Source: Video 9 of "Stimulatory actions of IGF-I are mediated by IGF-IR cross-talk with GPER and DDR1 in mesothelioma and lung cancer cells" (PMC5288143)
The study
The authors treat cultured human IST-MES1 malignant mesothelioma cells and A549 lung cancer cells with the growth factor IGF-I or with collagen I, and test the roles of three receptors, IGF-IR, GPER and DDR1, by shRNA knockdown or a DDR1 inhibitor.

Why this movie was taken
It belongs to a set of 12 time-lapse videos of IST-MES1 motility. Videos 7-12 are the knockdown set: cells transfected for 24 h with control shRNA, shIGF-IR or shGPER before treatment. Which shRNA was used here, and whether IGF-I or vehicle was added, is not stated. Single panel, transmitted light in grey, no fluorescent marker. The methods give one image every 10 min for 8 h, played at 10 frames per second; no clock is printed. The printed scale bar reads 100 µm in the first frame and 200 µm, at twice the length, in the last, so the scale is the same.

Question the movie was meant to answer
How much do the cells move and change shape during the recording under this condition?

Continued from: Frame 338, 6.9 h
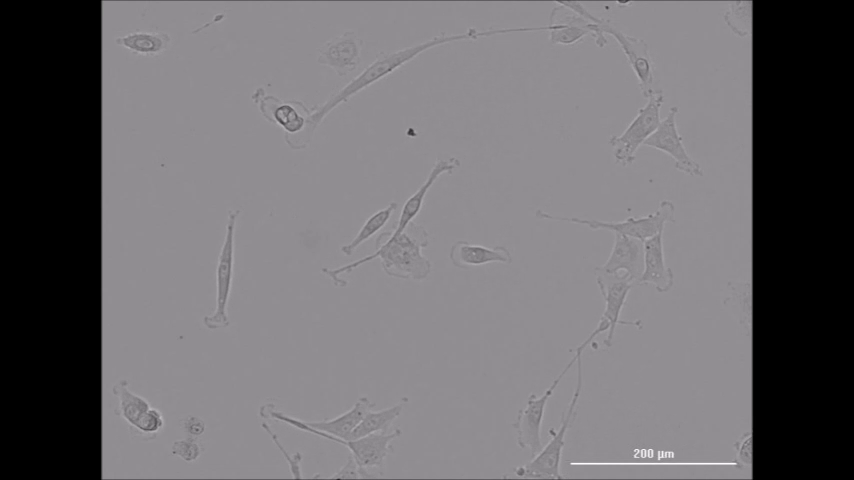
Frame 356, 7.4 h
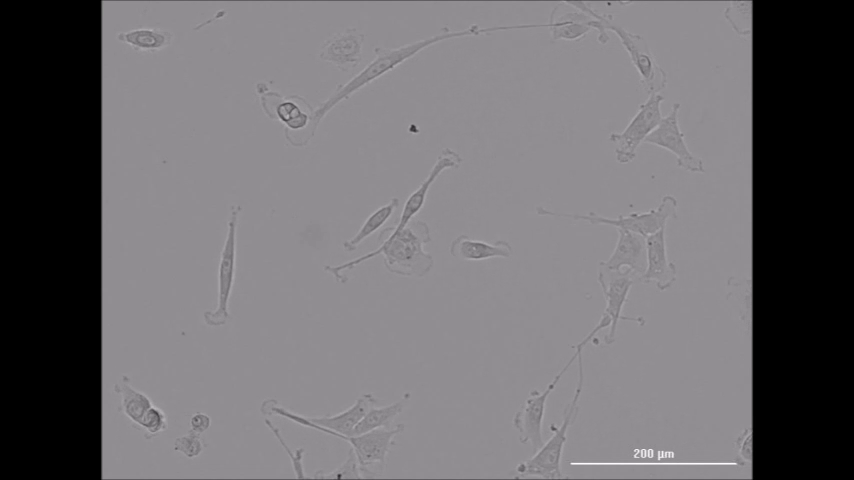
The cells are again shown as they were earlier, so nothing in this half hour is a new event. The pictures at 7.1, 7.3 and 7.4 h repeat those from about 4.8, 5.1 and 5.4 h. The upper suspected dying body's shift inward and then outward to a compact, dark-centred sphere is the excursion already seen up to 5.4 h, not another cycle, and the blunt pad on the compact cell right of centre and the rounder crescent of the left-hand spindle were formed then as well. Counting this stretch again would overstate both how often the loose body swings and how long the spread cells stayed anchored.

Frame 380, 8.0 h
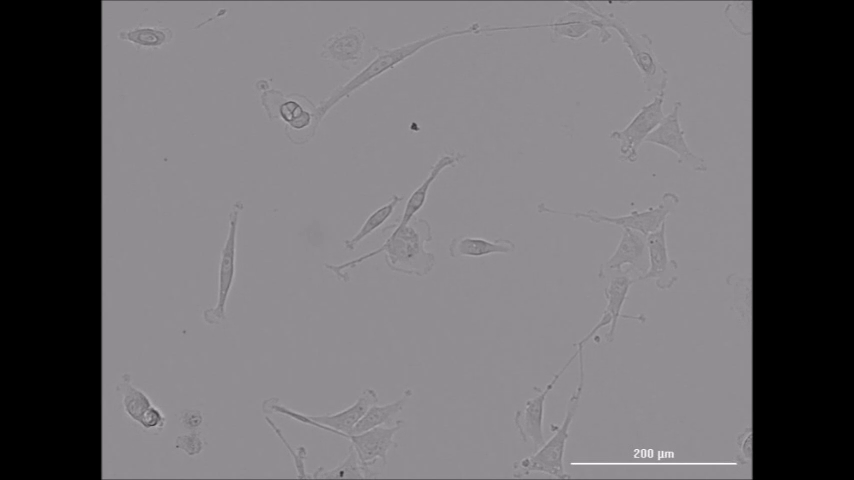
The film closes on cells already seen: from 7.6 to 8.0 h its pictures repeat those from about 5.7, 5.9, 6.0 and 6.3 h. The last new view of these cells is therefore the one at 6.3 h. The left-hand spindle's rounder pad, the collapse of the central bipolar cell's fan into prongs and the loose body's return all belong to that earlier stretch and did not happen a second time.

The final picture still gives the state in which observation ends: the spread cells are where they began to within a few micrometres, with edges redrawn and far attachments held. With IGF-IR targeted and only vehicle added, these cells are shape-changing but nearly stationary. Whether losing the receptor causes that cannot be told from this field alone, and the loose body's viability remains unresolved.

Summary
Cultured IST-MES1 cells, labelled on the film's opening card as vehicle and shIGF-IR, stand on the dish by adhesions that appear to hold against internal tension, while their edges keep changing shape, probably through actin turnover. Travel would need protrusion, body advance and rear release in sequence, and that sequence was not completed here. The cells began polarised (0.0 h), with spindles, lamellae and long processes. In the lower group one process shortened slowly, recoiled about 25 µm between 1.4 and 1.6 h, and had lost about 35 µm by 2.2 h; from about 2.6 h its cell put out a small fan of lamella at the stump but did not migrate. At upper right, one cell's ruffled process met a neighbour's lamella by about 2.7 h. The compact cell right of centre went from rounded to elongated by 2.2 h and kept lengthening to 6.3 h, its nucleus shifting only about 8 µm. The central bipolar cell filled the gap at its ruffled tip at 3.8-3.9 h and lost its fan by about 6.0 h, while its hooked process held. Loose bodies came and went, and one suspected dying body swung back and forth beside its fixed partner. I saw no clear division. After 6.3 h the film only repeats images from 4.5-6.3 h, partly out of order, so it holds 43 different images, 7.0 h at the stated ten-minute interval.

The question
The cells changed shape moderately but barely moved. Between 0.0 and 6.3 h the field drifts about 12 µm; with that removed, 17 nuclei or cell bodies end 0.3-8 µm from where they began, median about 4 µm, little more than the roughly 3 µm by which fixed debris appears to move. Shape change is clearest in the compact cell right of centre (0.0 versus 2.2 and 6.3 h) and the recoiled process (0.0 versus 2.2 h). The movie answers the descriptive question for the first 6.3 h. In the companion film labelled vehicle and control shRNA, most cells I could follow ended roughly 3-20 µm from their start and one went about 50 µm, so low motility is common without IGF-I, though that field looks somewhat more mobile. That is one field each, with rough tracking, and the control film also repeats images and is stored twice under different file names, so no effect of IGF-IR loss can be claimed.

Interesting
1. The compact cell beside the long spindle develops sharply bounded, apparently larger compartments (0.0 versus 3.8 and 6.3 h) while its lamella stays spread. They could be macropinocytic or stress vacuoles, or an engulfed cell. The change is fairly certain, its identity is not. Dextran uptake, LAMP1 and membrane labels, and a viability dye would separate these.

2. In the lower-right chain, one cell's process lies beside a neighbour's thin process at 0.0 h, appears to touch it by 2.2 h, and shares a Y-shaped junction from 3.8 to 6.3 h. This could be adhesion between cells or simple overlap; I am moderately confident of contact. Cadherin staining, membrane dyes in two colours and laser cutting would test it.

3. The abrupt recoil near 1.5 h suggests stored tension, and the small lamella that replaced the lost process without body movement suggests that neither release nor renewed protrusion alone is limiting. The recoil is clear, but the second idea rests on one cell. Laser severing of processes with paxillin imaging, with and without blebbistatin, would test both.

